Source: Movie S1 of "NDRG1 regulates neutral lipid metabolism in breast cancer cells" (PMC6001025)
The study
The authors study what the protein NDRG1 does in human breast cancer cell lines. They lower its level with lentiviral short hairpin RNAs (shRNAs) or overexpress it, then examine cell growth, survival, shape and lipids.

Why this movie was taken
It is one of three control movies (S1–S3), to be compared with three movies of NDRG1 knockdown cells (S4–S6). The cells are SKBR3, a human breast cancer line. The caption says only "SKBR3 control"; from the text, the control is an shRNA against GFP, which is not meant to lower NDRG1. Cells were plated, left to attach for 24 h, given fresh medium and filmed at 5% CO2 in a humidified chamber. Single panel, grey-scale phase contrast, no fluorescent marker. The methods give one image every 10 min for 48 h, but the file has 413 frames, more than that predicts, so the exact timing is uncertain. No clock or scale bar is visible in the first and last frames.

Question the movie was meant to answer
How do control SKBR3 cells behave over time, in terms of cell shape and division?

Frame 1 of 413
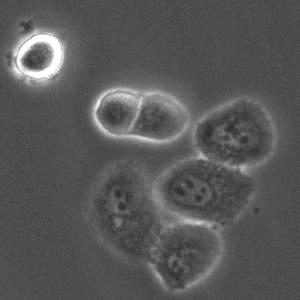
SKBR3 cells are human breast cancer cells that carry amplified HER2, and in other work this receptor's signalling drives their growth and division. An adherent cell like this normally spreads on integrin-based attachments during interphase, loosens them and rounds up for mitosis, divides by cytokinesis, then spreads again. The shRNA here targets GFP, so NDRG1 should remain at its usual level. The movie therefore sets the baseline for shape and division against which the knockdown cells, including any change linked to lipid handling, will be judged.

Most cells are now in interphase: four are well spread and thin, with intact nuclei holding several dense nucleoli, which suggests active ribosome production. Their granular cytoplasm is probably rich in organelles and vesicles, though phase contrast cannot identify lipid droplets. These four touch in a loose epithelial cluster and have broad, smooth outlines with no long protrusions.

Beside them, two thicker, rounder cells press together along a sharp, straight boundary. They are probably sisters that divided recently and have not fully respread, but two cells that simply adhered would look similar. A separate cell is rounded and strongly refractile, so it is barely spread; it could be in mitosis, poorly attached or dying, and a single frame cannot decide.

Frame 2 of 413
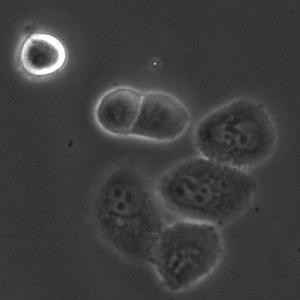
The spread cells stay in interphase over this single interval: their outlines and contacts hold, so adhesion to the dish and to neighbours is steady. In the elongated cell at the cluster's edge, the nucleus now shows three distinct nucleoli where two stood out before. The nucleus has probably turned slightly, as interphase nuclei can when the cytoskeleton pulls on them, although a small focus change would look similar. Persisting nucleoli argue against imminent mitosis there, since they normally disassemble in prophase.

The paired cells keep the same sharp boundary and have not measurably respread, which neither supports nor weakens the idea that they are sisters. The isolated round cell has shifted slightly and its outline has changed, consistent with weak anchorage and a mobile cortex. It shows no cleavage furrow or obvious blebbing, so mitosis, poor attachment and early death all remain possible.

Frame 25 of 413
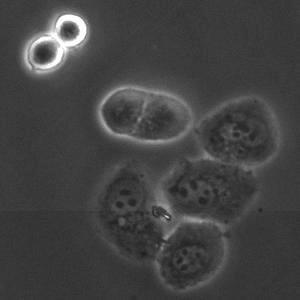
The isolated round cell has divided, so it was in mitosis and early death is now unlikely. It stayed round through frame 12, and at frame 13 was two lobes joined by a narrow waist, each holding a dense band that is probably segregated chromosomes. An actomyosin ring would normally drive such furrowing. Over frames 14–16 both daughters then distorted and threw out irregular blebs, consistent with cortical pressure being released while the furrow closed. One daughter swung round the other and lay partly over it at frames 18–20, so neither can have been firmly anchored to the dish. A last small bleb at their junction, seen at frame 21, was gone by 23. They are now two smooth, refractile spheres that have not begun to respread; phase contrast cannot show whether abscission is complete.

The older pair has lost the notch between its cells. Its boundary, crisp until frame 23, is fainter in the last two frames, too briefly to count as a change in contact rather than focus. SKBR3 cells have lost the E-cadherin gene (PMC2361216), so other molecules probably hold such pairs together. The four spread cells remain in interphase.

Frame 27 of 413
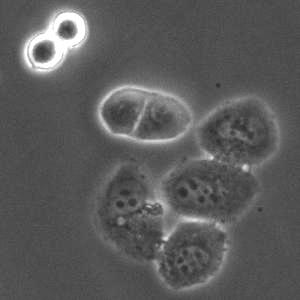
The system is largely holding steady: the new daughters remain round and refractile over these two intervals, so they have not re-formed the adhesions needed to spread. Their waist persists and the dark interiors show no resolvable nuclei, so nuclear re-formation and abscission cannot be judged.

The older pair's dividing boundary is again a sharp, continuous line, as it was before its brief fading, so the two cells most likely remain separate beneath a shared smooth outline.

The four spread cells stay in interphase, with nucleoli persisting. In the middle cell they are arranged differently, consistent with slight nuclear rotation, though focus also varies here. Small bright points appear where this cell meets its upper neighbour; they may be locally thickened or ruffling edges at the contact, while the contact itself holds. These cells are remodelling their margins slightly without migrating or rounding for mitosis.

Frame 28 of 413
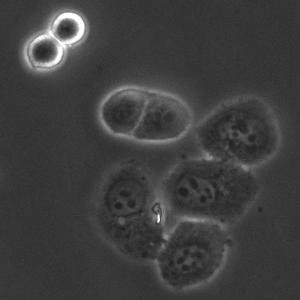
The cells show no clear new step in division or spreading over this interval. The whole field is dimmer and nuclei sharpen in several cells at once, so a change in exposure and focus explains most of the difference.

That clearer view supports interphase in the spread cells. The elongated cell has a smooth, complete nuclear outline around three nucleoli, and its neighbours also keep distinct nucleoli, so none shows the nuclear breakdown expected as mitosis begins.

The new daughters are still round and barely attached, but with less glare they meet at a narrow contact between two nearly complete spheres. Furrow ingression is therefore probably finished, although a thin intercellular bridge could remain unseen. The older pair keeps its boundary and has not respread.

The bright points between the middle and upper cells are weaker while their contact persists, so the ruffling suggested at frame 27 may have been partly optical.

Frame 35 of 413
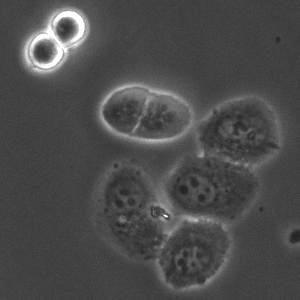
The spread cells keep remodelling their edges while staying in place. The upper and lowest cells put out short spikes and folds that appear and vanish within a frame or two, and the lowest cell ends with a smoother margin where a small projection had stood. This fits local actin assembly and retraction that produces no net migration. It also makes real ruffling at the contacts more likely than the optical explanation favoured at frame 28. Nucleoli persist in all four, so none is visibly entering mitosis.

The new daughters remain round, refractile and joined about 20 frames after furrowing. That is probably more than two hours, though the timing is uncertain. Many adherent cells respread sooner, so these two probably have weak attachment to the dish, or are slow to rebuild it.

The older pair shows a straighter boundary, a small notch at one end and more distinct granules, but no spreading. This suggests two separate cells held together under cortical tension, although focus affects the granularity.

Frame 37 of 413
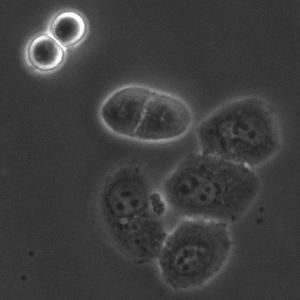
The cells are in a quiet stretch, with no new division, rounding or spreading over these two intervals. The four spread cells stay in interphase: the elongated cell's complete nuclear outline around three nucleoli is especially clear, and the others keep their nucleoli too. Short irregularities appear on the lowest cell's margin at frame 36 and are gone by frame 37. This fits brief actin-driven protrusion and retraction, but drifting particles could mimic some of the spikes, so the case for ruffling is less firm than I suggested at frame 35.

The new daughters remain round and poorly attached. With less glare they press together along a short, flat contact, as two cells would if adhesion and cortical tension balanced there. Whether abscission is complete still cannot be seen.

The older pair keeps its dividing boundary, but its notch and granules are less distinct in this dimmer view, so they are weak evidence for the cortical tension proposed at frame 35.

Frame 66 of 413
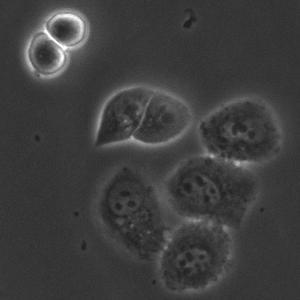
The older pair has become polarised: one cell now pulls into a tapered, pointed extension away from its partner. The pair was smoothly oval through frame 49; a dark, irregular projection stood at one corner at frame 50, a point remained there at 51, and it grew outward until about frame 60 while the flank behind it straightened. Actin-driven protrusion probably found an anchorage, with contractile tension then drawing the edges taut. A similar dark projection at the tip at frame 56 is probably another ruffle, although a drifting particle could look the same.

The boundary between the two cells now curves and ends in a clear notch, which restores support for two separate, tensioned cells that I downgraded at frame 37. They still adhere, so the first cell has begun changing shape without separating.

The newer daughters are no longer alike. The lower one has lengthened and its bright rim has shrunk by about 40% since frame 48, while its sister's is almost unchanged, so it is probably beginning to flatten. All four spread cells keep their nucleoli and so remain in interphase. The upper cell's margin facing the pair has rounded, and the middle cell's free edge has drawn inward beside a new corner, suggesting local retraction without migration.

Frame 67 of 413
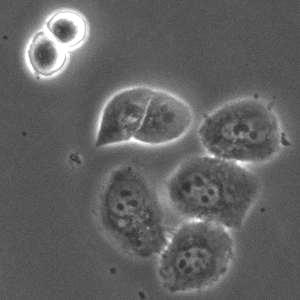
The older pair holds its new polarity: the tapered tip stays at the same spot and the edges beside it remain taut, as expected if the tip is anchored to the dish and balanced by contractile tension. It neither advances nor retracts, so this looks like a stable attachment rather than active migration. The boundary between the partners is less distinct near the notch, but the notch persists. With the whole field brighter, that probably reflects exposure or focus rather than loosening contact.

The newer daughters remain pressed together. The brighter exposure exaggerates their glare, so this frame cannot show whether the lower one's flattening is continuing.

The four spread cells keep their nucleoli and therefore remain in interphase. The elongated cell's upper end is slightly blunter, and fine bright irregularities persist where it meets the lowest cell, consistent with small-scale edge remodelling while contact is maintained.

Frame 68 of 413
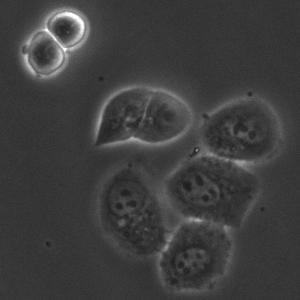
The lower of the newer daughters is losing its rounded form ahead of its sister. Now that exposure has returned to its usual level, its bright rim is less than half as extensive as at frame 48, while its sister's is nearly unchanged. A thinner cell bends less light, so this fits the start of flattening, probably as new adhesions let it spread against cortical tension. The two still meet along a straight, flat contact. A small knob on the lower daughter's outer side could be a bleb or an adhering particle.

The older pair keeps its tapered tip, taut flanks and notch in the same places, so the polarised cell still appears anchored and under tension without advancing. Its boundary with its partner is fainter toward the notch, but earlier fading like this reversed, so it is not evidence of loosening.

The middle and elongated cells show complete nuclear outlines around distinct nucleoli, and the other two spread cells keep theirs, so all four remain in interphase. The lowest cell's margin looks more angular, consistent with slight edge remodelling while its contacts hold.

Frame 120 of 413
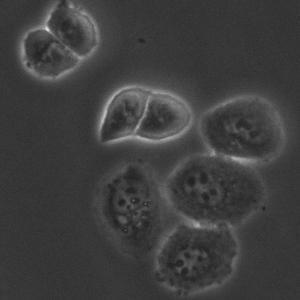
The newer daughters have respread, the lower one first, so they were slow to rebuild adhesion rather than unable to attach. The lower cell's glare kept falling, its outline broadened by frame 74, and by 94 it was flat with internal structure showing. Its sister stayed a bright dome while lengthening along their contact from about frame 80, and flattened by about 111, later adding a pointed projection. Integrin adhesions and actin protrusion probably drive this, while their longer shared boundary shows that they still adhere. At the stated 10-min interval, about 8 hours passed between furrowing and the lower cell's first loss of glare and 13 hours before it was flat, though the timing is uncertain.

The older pair has instead become more compact and refractile, the bright rim about doubling since frame 66. Its tip has drawn in a little and its boundary has sharpened, suggesting contraction or partial loss of spreading without separation.

The four spread cells keep their nucleoli, indicating continued interphase. The elongated cell's lower end has thinned and its bright contact with the lowest cell has gone, probably through local retraction. Small refractile bodies now stand out around its nucleus; they could be lipid droplets or other vesicles. The middle cell has lost its sharp corner and become oval.

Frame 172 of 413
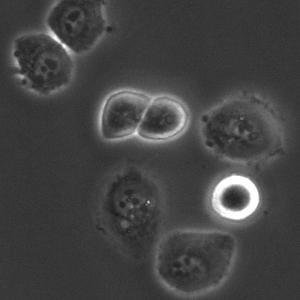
The middle cell has abruptly left its spread state and is probably entering mitosis. It was flat with four clear nucleoli through frame 168, was drawing in at 169 with nucleoli still visible, and was a compact, highly refractile body by 170, so adhesion loss and cortical rounding took about two frames (20 min at the stated interval). In other cells, focal adhesion disassembly, cortical actomyosin tension and osmotic pressure drive this. The sphere sits toward one end of the cell's former area, so retraction was uneven. No chromosomes or furrow are visible, and detachment or early death remains possible. Its contacts with both neighbours are lost, yet they stay spread; the lowest keeps a nearly straight edge on that side.

The newer daughters have flattened further, showing nuclei with distinct nucleoli, consistent with return to interphase. Their edges bear small projections and their shared contact has shortened, so they are spreading outward while still adhering.

The older pair goes the other way: the tapered tip has blunted and its notches deepened, so that anchorage was not permanent.

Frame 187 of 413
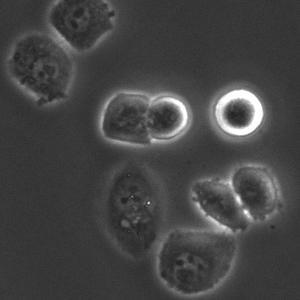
The middle cell has completed the mitosis suspected at frame 172, ruling out early death or detachment. It stayed spherical through frame 177, was oval at 178 with two dense bands apart, as expected of chromosomes separating in anaphase, and was two lobes joined by a narrow waist at 179. Its daughters bulged at their outer sides at 180, probably blebbing as the furrow squeezed the cell, and were flattening by 182. This respreading within about three frames, against about 50 before the first division's daughters even began to flatten, shows that slow reattachment is not typical of every control cell. In other cells, daughters respread along retraction fibres left by the rounding mother (PMC7614879). The first mother was probably poorly anchored, whereas this one may have kept such remnants, though none are clearly resolved here.

The upper cell has now rounded up, probably entering mitosis. It was still flat with nucleoli at frame 183 and touching a new daughter; its nucleoli had become indistinct by 184, and it was an oval, refractile body by 185 and a sphere by 186, losing that contact. No chromosomes or furrow are visible.

In the older pair, the formerly tapered cell has flattened and revealed internal granules, reversing its compaction, while its partner stays rounded and they remain joined.

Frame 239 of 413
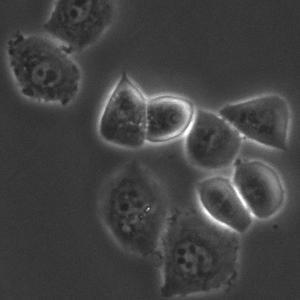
The upper cell has completed division, confirming that its rounding was mitotic. By frame 200 the sphere held a dense bar, probably chromosomes aligned at metaphase. It was furrowing and blebbing heavily at 205–206, and by 209 had become two flat daughters sharing a straight boundary. At the stated interval it stayed rounded for about three hours, but its daughters respread within about 40 minutes of furrowing, so two of three divisions now show rapid initial respreading. One daughter has spread against the rounded partner of the older pair; its sister has a taut, triangular outline, probably anchored at its corners.

The middle cell's daughters have stalled after their quick start: their projections were gone by about 192, and they remain smooth, compact and joined. Rapid flattening therefore does not guarantee continued spreading.

The lowest cell pushed out a ruffled, probably actin-driven, lobe by 204 and now meets the elongated cell again. Both retain nucleoli, indicating interphase. The older pair's flattened cell has pulled into a new point since 235, showing that its polarity is reversible. The first division's daughters remain spread with active edges, but their bright, straight contact has faded since 187 to a narrow gap bridged by short processes, so they are beginning to part.

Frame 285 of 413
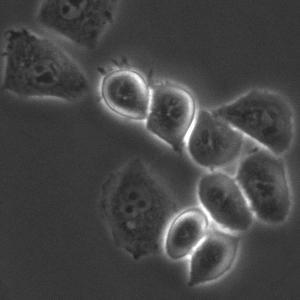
The lowest cell has divided, the fourth division seen. It drew in at frame 245 and was rounded by 246, abandoning its contact with the elongated cell. It was still a sphere at 257, elongated and began to furrow at 258, and both lobes bristled with blebs at 259–260 before smoothing by 262. As in the earlier divisions, the blebs were drawn back without harm, so they probably release cortical pressure during cytokinesis. One daughter flattened first and gained an anchored corner. Its sister, round at 262, spread a rough, ruffling margin by 270, then recoiled into a smooth oval by 272. Early protrusion probably outran stable adhesion, so cortical tension pulled the edge back.

The middle cell's daughters behaved similarly, but have since enlarged and lost glare, so the stall I described at 239 was only a pause.

The older pair has swapped states. Its flattened cell extended ruffles toward a first-division daughter, then rounded between 284 and 285, leaving fine projections that are probably retraction fibres. Its partner flattened by 270 and now carries the point. The rounding could be contraction or early mitosis. Only the elongated cell of the original four remains undivided, still with clear nucleoli.

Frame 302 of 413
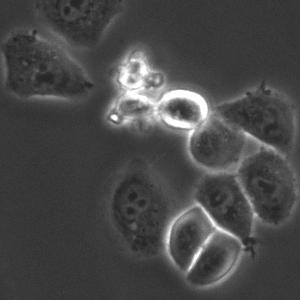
The older pair has left interphase almost in step, and the first cell is already dividing. That cell was refractile and round by frame 286; its partner lost its anchored point at 289 and was rounded by 290–291, favouring mitotic entry over the simple contraction I considered at 285. Such close timing strengthens the case that they are sisters, though shared stress could also round both.

The first cell stayed smooth through 299, deformed at 300, and at 301 was two lobes, each with a dense band that is probably segregated chromosomes. It is now covered in refractile blebs and small bodies. Coming straight after a furrow, this is most likely violent cortical blebbing during cytokinesis, as in the earlier divisions, rather than apoptosis, although two smooth daughters are not yet visible. Its partner remains intact but is now oval, possibly elongating in anaphase, with no furrow.

The lowest cell's daughters have overcome the earlier recoil: since about 296 they have flattened along a long, straight shared boundary, probably as adhesion caught up with cortical tension. The adjoining middle-cell daughter has also flattened, with clearer nucleoli and a ruffling corner. The elongated cell remains in interphase.

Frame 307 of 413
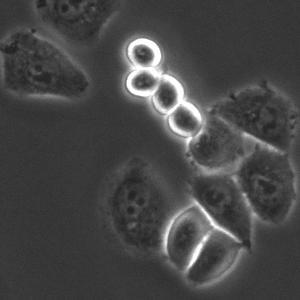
Both cells of the older pair have divided, making these the fifth and sixth divisions. The blebs that covered the first cell at frame 302 did not fragment it: its two lobes drew in their small bodies and were smooth by about 306. Its partner had pinched into two lobes by 303, blebbed at 304–305, then smoothed by 306. In other dividing cells, ring constriction raises internal pressure, and polar blebs, formed where membrane and cortex part or the cortex ruptures, help release it (PMC6933522); actin and myosin then rebuild beneath each bleb and pull it back. Similar repair probably occurred here.

Four similar-sized, round daughters now form a chain, still touching and not yet respreading; abscission cannot be seen. Furrowing only about two frames apart, at 301 and 303, strengthens the case that the mothers were closely synchronised sisters.

The elongated cell keeps its three nucleoli, so it remains in interphase, and the lowest cell's daughters hold their straight shared boundary. The spread cell touching the chain has gained small edge projections, probably from actin remodelling.

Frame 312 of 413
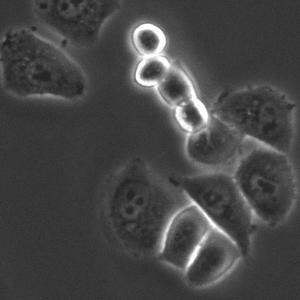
The four new daughters are leaving mitosis at different rates. The third cell in the chain, counting from the free end, lost its refractile glare by frame 309, about six frames after furrowing (roughly an hour at the stated interval). It then kept a thin, pale margin along its outer side, probably an actin-driven lamella gaining adhesion. The fourth is losing glare only now, at its contact with the third, so it may be starting to flatten. The two at the free end remain smooth spheres. Near-synchronous division therefore does not ensure synchronous respreading; local anchorage or leftover adhesive remnants may set the pace. All four stay attached as the chain straightens.

The middle-cell daughter bordering the lowest cell's pair has kept a pointed projection toward the elongated cell since frame 308, so it is longer-lived than earlier flickering spikes. One of that pair has gained a sharper, probably anchored corner. The elongated cell keeps its three nucleoli and remains in interphase.

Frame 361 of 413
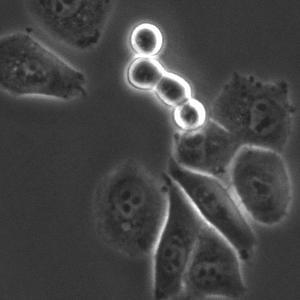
The four newest daughters have failed to hold their first step toward spreading. The third cell, which I read at frame 312 as gaining adhesion, had lost its pale margin and was refractile again by 320, as was the fourth, so that flattening was a transient recoil-prone attempt. All four stay round and joined more than 50 frames after furrowing (about nine hours at the stated interval), resembling the slow first division. Cortical tension probably still outweighs weak adhesion; their smooth, intact outlines give no sign of death.

The lowest cell's daughters do the opposite. One ruffled at its free end by 328, and by 337–345 both had stretched away from the cluster and flattened, showing several nucleoli, consistent with interphase. Their shared boundary has dimmed as they thinned. The neighbouring middle-cell daughter has narrowed into a spindle pointed at both ends, suggesting tension between anchored tips.

The elongated cell has drawn in its pointed end and become oval, but keeps three nucleoli: still interphase. No new division occurred.

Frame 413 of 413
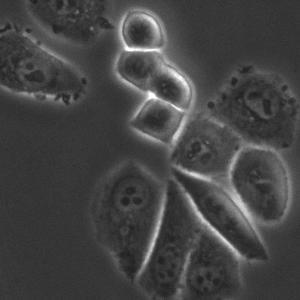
The four newest daughters have begun to respread one by one, so the failure I described at frame 361 was a long delay. The fourth, beside the spread cluster, was still a bright sphere at frame 370, with fine irregularities around its base that were probably exploratory protrusions. By 371–372 it had lost most of its glare and gained straight edges. It then extended a thin process that had become a firm corner by 378, leaving a taut quadrilateral it has held since. This suggests anchored corners with contractile edges strung between them. It waited almost 70 frames from furrowing, yet flattened in about two, as if a threshold of adhesion had been crossed.

The first cell gained a pointed tip by 384 and broadened along a straight contact, and the second lost its glare by 396–404. The third stays the most rounded, although its glare is fading.

The elongated cell has drawn out a new tapered end beside the lowest cell's daughter, but its three nucleoli show it is still in interphase. It ends as the only one of the original four not to divide. No division was added to the six, and no cell visibly died.

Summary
SKBR3 cells cycle between adhesive spreading and mitotic rounding. Attachment probably balances cortical tension in interphase; adhesion then loosens, the cell rounds within a few frames and divides, and its daughters rebuild contact with the dish. Seven cells became thirteen through six divisions, with no visible death. At the stated 10 min per frame, furrowing came at about 2 h in the isolated cell (frame 13), 30 h in the middle cell (179), 34 h in the upper cell (205), 43 h in the lowest cell (258), and 50 h in both cells of the older pair (301 and 303). If 413 frames span 48 h, about 7 min each, these times shrink by about 30%. The five cells seen rounding took roughly 9–20 frames from rounding to furrow. All six divisions blebbed during cytokinesis, most of them violently, and every daughter recovered a smooth outline.

Respreading varied most. Daughters of the middle, upper and lowest cells flattened within a few frames, although some recoiled or paused. Those of the isolated cell and the older pair stayed round for roughly 50–100 frames. Interphase cells remodelled their edges with little net migration, yet by frame 413 several had become polygonal or spindle-shaped. The elongated cell never divided.

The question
Control SKBR3 cells are mostly broad, smooth-edged and flat in interphase (frames 1, 35 and 120), becoming more angular, with ruffles and pointed ends, later (285 and 413). They round up, bleb as they split into two similar-sized daughters, and usually remain in contact, although the isolated cell's daughters drew apart after about frame 187. Frames 12–16, 168–182, 183–209, 245–262 and 284–307 show the six divisions; 68–120, 370–378 and 413 show delayed respreading.

The movie answers the question clearly for these cells, but only partly for the population: it follows seven founders, with uncertain timing and no complete division-to-division cycle, and another control movie (S3) contains more elongated, pointed cells. Chromosomes show only as occasional dense bands and abscission is not resolved. It cannot show what NDRG1 does without the knockdown movies.

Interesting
1. Respreading speed differed sharply between divisions. In this movie the three broadest mothers gave fast-flattening daughters, while the barely spread isolated cell and the compact pair gave slow ones. Prior spreading is not enough to explain it: the pair had flattened before rounding, and in control movie S2 a broad, flat mother left fibre-like strands yet had daughters that stayed round for tens of frames. Losing anchorage during cytokinesis may matter more, since the isolated cell's daughters swung over one another; this is a guess. Paxillin and membrane reporters, with micropatterned fibronectin, could test it.

2. The older pair rounded about four frames apart and furrowed about two frames apart, nearly 300 frames into the movie. Sisters may inherit similar cycle timing, or neighbours may share a local cue. The synchrony is clear, but their kinship is only probable. Lineage tracking with a FUCCI reporter could compare sisters with unrelated touching cells.

3. The elongated cell did not divide in 413 frames, nor did the first division's daughters in about 400, while others did. Some cells may be quiescent, arrested or simply slow-cycling. I am confident of the absence of division, but not of the reason. Live CDK2 activity imaging followed by EdU, Ki-67 and p21 staining would separate these.

